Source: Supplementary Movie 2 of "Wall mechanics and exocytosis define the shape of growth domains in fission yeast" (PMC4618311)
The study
The authors combine live imaging, image quantification and mechanical modelling to ask how the shape of the growth domains at the cell ends of the rod-shaped, walled fission yeast Schizosaccharomyces pombe is set.

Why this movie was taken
It illustrates a labelling technique for following deformation of the cell wall. Fluorescent quantum dots (Qdot 605, streptavidin-conjugated) are attached to the outside of the wall through biotinylated lectin, so that they act as fiducial marks on wall elements. No mutation or drug treatment is mentioned for this cell. Left panel: Qdot fluorescence, apparently shown with inverted contrast (Qdots dark on a pale background). Right panel: transmitted light view of the same cell. Images are Optical Axis Integration of the two most equatorial microns of the cell body, one every 5 min; the printed clock runs from 0 to 125 min (the caption says 120 min). The bar in the right panel is 5 µm. The frames shown do not label which end is the old or new one.

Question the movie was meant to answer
How are the Qdot marks distributed along the cell outline, and does their position change over time relative to the cell's shape and size?

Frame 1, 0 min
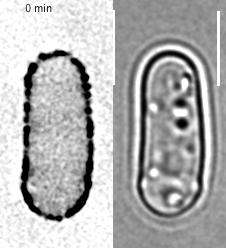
A single fission yeast cell is held in its rod shape by an elastic wall of glucans and galactomannan, stretched by turgor pressure. Fission yeast is known to grow only at its ends: Cdc42-directed actin cables and exocytosis deliver wall synthases there, turgor strains the softer new wall, and the sides stay nearly inert. After division the old end normally grows first, and the new end joins later in G2. Lectin probably binds the galactose-rich outer coat, so each Qdot tags a piece of existing wall. Wall that expands should carry its marks apart and dilute them, while non-growing wall should keep their spacing.

The cell is now in interphase, about 11 µm long and 4.4 µm wide, with no septum and with refractile granules, probably lipid droplets, in its cytoplasm. Its wall is tagged almost all the way round, in clusters with short gaps, including at both tips, so the marks start with no large bare region. The lower end meets the flank at a slight rim with bright spots on both sides, possibly a division scar, which would make it the new end; this is a guess. One frame cannot show which end is growing.

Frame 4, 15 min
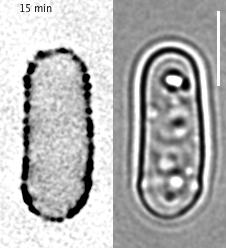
The cell has begun to expand its wall at the upper end, where the labelled coat is being stretched and diluted. The nearly continuous band over that tip has loosened into separate clusters joined by faint signal, and the labelled arc on one shoulder has thinned, progressively over the four time points. The flank marks keep their order and spacing, so the sides behave as inert wall and label loss over the whole cell is an unlikely explanation.

Total elongation is only a few tenths of a micron, with width unchanged. The lower outline also advances slightly and its tip label looks sparser, so weak growth there is possible; old-end-only growth cannot be concluded yet. Probably exocytosis is supplying synthases and new glucan while turgor strains the softer tip, spreading existing wall as unlabelled material is added.

Cytoplasmic granules rearrange within minutes while the flank marks stay put, so the marks report wall movement rather than cytoplasmic motion.

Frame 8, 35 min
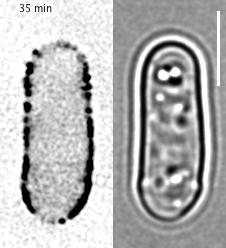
The cell is now clearly growing, faster at the upper end than at the lower. The upper tip has advanced about 0.4 µm in 20 min, against roughly 0.2 µm at the lower end, with no change in width and no septum.

The upper dome wall is stretching as it advances: the cluster on one shoulder has moved outward and away from the apical marks, widening that gap from about 1.5 to 2 µm, while the apical and opposite-shoulder label has faded into sparse spots. Older wall is therefore being displaced from the apex toward the sides, probably as inserted glucan yields under turgor. Flank marks and the lower rim have held their positions, so wall reaching the flank appears to stop expanding.

The lower tip has also lost most of its label except one bright cluster. A faint mark at its pole has moved outward by about as much as the outline, so this end is probably growing too, at a little under half the upper rate. Growth alone may not explain all the loss; shedding or movement out of the imaged slice could contribute.

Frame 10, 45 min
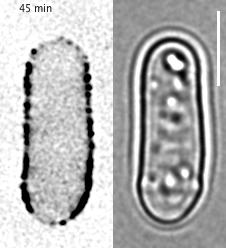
The cell keeps extending mainly at its upper end, where old wall is moving from the dome into the flank. This apex has advanced about 0.3 µm in 10 min, too short an interval to say whether growth has sped up. Meanwhile the bright shoulder cluster has gained almost no axial distance. It has moved outward by roughly 0.1 µm and now sits farther behind the apex, about 0.9 µm instead of 0.6 µm. The dome is thus renewing itself ahead of this older wall, probably as newly inserted glucan yields to turgor. The dome keeps its width and rounded profile while only isolated spots remain across it, and the flank beads hold their spacing, so expansion is still confined to the dome.

The lower tip has advanced by about 0.1 µm, and its surviving cluster has separated slightly from the neighbouring flank band. This supports slow growth there, though the displacement is near the measurement limit. The cell still shows no septum.

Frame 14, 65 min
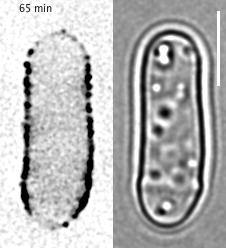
The cell keeps extending at both ends. Over 20 min the upper tip gains about 0.5 µm, slightly faster than its earlier average, and the lower tip about 0.25 µm. The lower end has kept to roughly half the upper rate since filming began, and its growth is now obvious because its outline advances past a rim that stays fixed and the bare wall around its pole widens. The near-constant ratio gives no sign of an end switching on during the movie. In other work the new end starts growing in early G2 (PMC3507836); if the lower end is the new one, this cell had probably passed new end take-off before the first frame.

The upper dome is stretching from its pole outward. A faint mark at the pole rides forward with the tip, while its neighbour, if tracked correctly, separates from about 0.6 to 0.9 µm. The bright shoulder cluster again gains no axial distance, moving about 0.2 µm outward and ending 1.4 µm behind the apex. This wall is probably expanding sideways as it joins the flank and stiffens or loses synthase supply. Flank marks keep their axial spacing, and no septum has formed.

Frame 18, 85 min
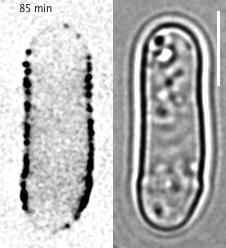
The cell has kept growing at both ends but is beginning to slow. Over 20 min the upper tip gains nearly 0.5 µm and the lower about 0.2 µm, bringing the cell to roughly 13.6 µm with its width unchanged and no septum. Most of this comes before 80 min; in the last 5 min the upper tip advances only about 0.06 µm, less than half its previous pace, and the mark at its pole slows with it.

The upper dome wall now shows a gradient of movement. The mark near the pole advances almost with the tip (about 0.4 µm), its neighbour only about 0.2 µm, and the shoulder cluster not at all. The first two separate from roughly 0.9 to 1.1 µm, which supports the earlier tracking. The shoulder cluster moves about 0.15 µm outward and is almost in line with the flank, 1.7–1.8 µm behind the apex. Probably wall insertion and yielding to turgor are strongest near the pole, and this wall is completing its passage into inert flank.

The lower cluster shifts slightly forward and outward but lags its pole, suggesting slower expansion of the same kind. Flank spacing remains stable.

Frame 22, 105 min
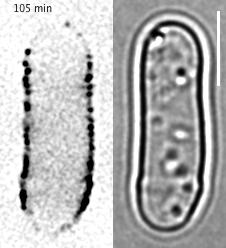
The cell has nearly stopped expanding its wall. The upper tip gains only about 0.1 µm in 20 min, against nearly 0.5 µm over the previous interval. That gain tapers off over the first 15 min, continuing the slowdown that began just after 80 min, and the lower tip shows no clear advance.

The dome marks slow with it: the two near the pole move forward about 0.1 µm and do not separate further, while the shoulder cluster hardly moves. The wall has thus stopped stretching at the same time as the outline stops advancing, which ties mark displacement to tip growth rather than to slow slippage of the label.

At about 13.7 µm, the cell is near the length at which fission yeast usually enters mitosis, when polarity factors leave the tips and growth slows or halts (PMC8221806). That is the likeliest cause, but no septum or spindle is visible, and stress or phototoxicity could also halt growth. Granules still move, so the cytoplasm remains active. The lower cluster fades and reappears, suggesting blinking or focus changes rather than loss.

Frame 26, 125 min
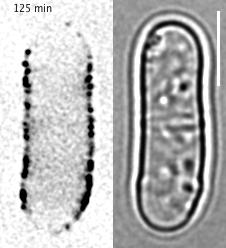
The cell is dividing: it has stopped building wall at its ends and is apparently laying down a septum across its middle. A transverse band, absent through 110 min, appears beside one flank at 115 min and spans the width at 120 min; it persists at 125 min, though fainter toward the other flank. Whether the septum has closed is unclear, since this optical view could include its edge above or below the midplane.

Tip growth began to slow about 30 min before the band appeared, which strengthens mitotic entry over stress as its cause. Neither tip advances measurably, and the dome marks hold their positions. In fission yeast, a contractile actomyosin ring guides glucan synthases inward at this stage, so secretion has probably been redirected from the tips to this site.

Flank marks beside the septum keep their spacing, showing that division has not detectably stretched the outer wall there. The daughters have not separated. The lower-tip mark's repeated brightening without displacement supports blinking or focus changes.

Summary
The cell grows by inserting new wall at its ends, while turgor pressure stretches that wall and the sides act as an inert tube. Both ends grew from the start, the lower at about half the upper rate (roughly 0.011 against 0.023 µm/min up to 80 min), so no end visibly switched on during the movie. The cell lengthened from about 10.8 to 13.8 µm at nearly constant width, with roughly 70% of the gain at the upper end. Over that dome, Qdot-tagged wall thinned into sparse spots. Wall near the pole rode forward, while shoulder wall moved outward and joined the flank by about 85 min. Elongation slowed from 80–85 min and had almost stopped by 100 min, and a transverse band, probably the septum, appeared near midcell at 115–120 min. This sequence fits mitotic entry, after which secretion is known to shift from tips to division site, although no molecular marker shows that shift here. Wall insertion is inferred from sparser marks and known biology; in a companion movie of another cell, the glucan synthase GFP-Bgs4 caps the ends that lose Qdots.

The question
The movie answers clearly for this cell. At 0 min the Qdots tag almost the whole outline, including both tips. They then thin selectively over the expanding ends, while labelled sides remain (35, 65 and 85 min). Relative to the cell's shape, flank marks keep their axial spacing as the cell lengthens, whereas dome marks separate and shoulder marks move outward into the cylinder. Dome marks slow and stop when growth does (80–100 min), so their displacement reports wall expansion. The answer is partial for strain values: few dome marks survive, the view is a thin equatorial slice, and blinking, bleaching or shedding may remove signal. Strongly labelled area fell by about half even on the non-growing mid flanks, against about 85–95% at the ends.

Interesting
1. The upper shoulder wall apparently stretches around the cell without lengthening along it. From 35 to 125 min the bright cluster moves about 35% farther from the cell axis with no axial advance. On the opposite shoulder, two fainter marks move about 70% and 30% farther out while the distance between them stays near 0.75 µm. This could mean anisotropic yielding where dome becomes cylinder. Confidence is moderate (three marks in one cell, one plane); three-dimensional tracking of many marks would test it.

2. The lower end grows lopsidedly. One side keeps dense label and becomes flattened, while the other loses label and rounds outward, mostly between 35 and 85 min. The growth zone may be off-axis, perhaps because the scarred or stiffer wall resists. Confidence is moderate for the asymmetry, low for its cause; imaging Cdc42 activity and birth scars alongside Qdots would help.

3. The division band lies within about 0.2 µm of the current cell middle, which unequal growth has moved about half a micron along the fixed flank marks. Site selection may follow the moving centre, probably through nuclear position and Pom1–Mid1; Mid1 and the tip complex with Pom1 are known to place the division site (PMC5863765). Confidence is moderate to low; imaging nucleus and Mid1 with Qdots, or displacing the nucleus, would test it.

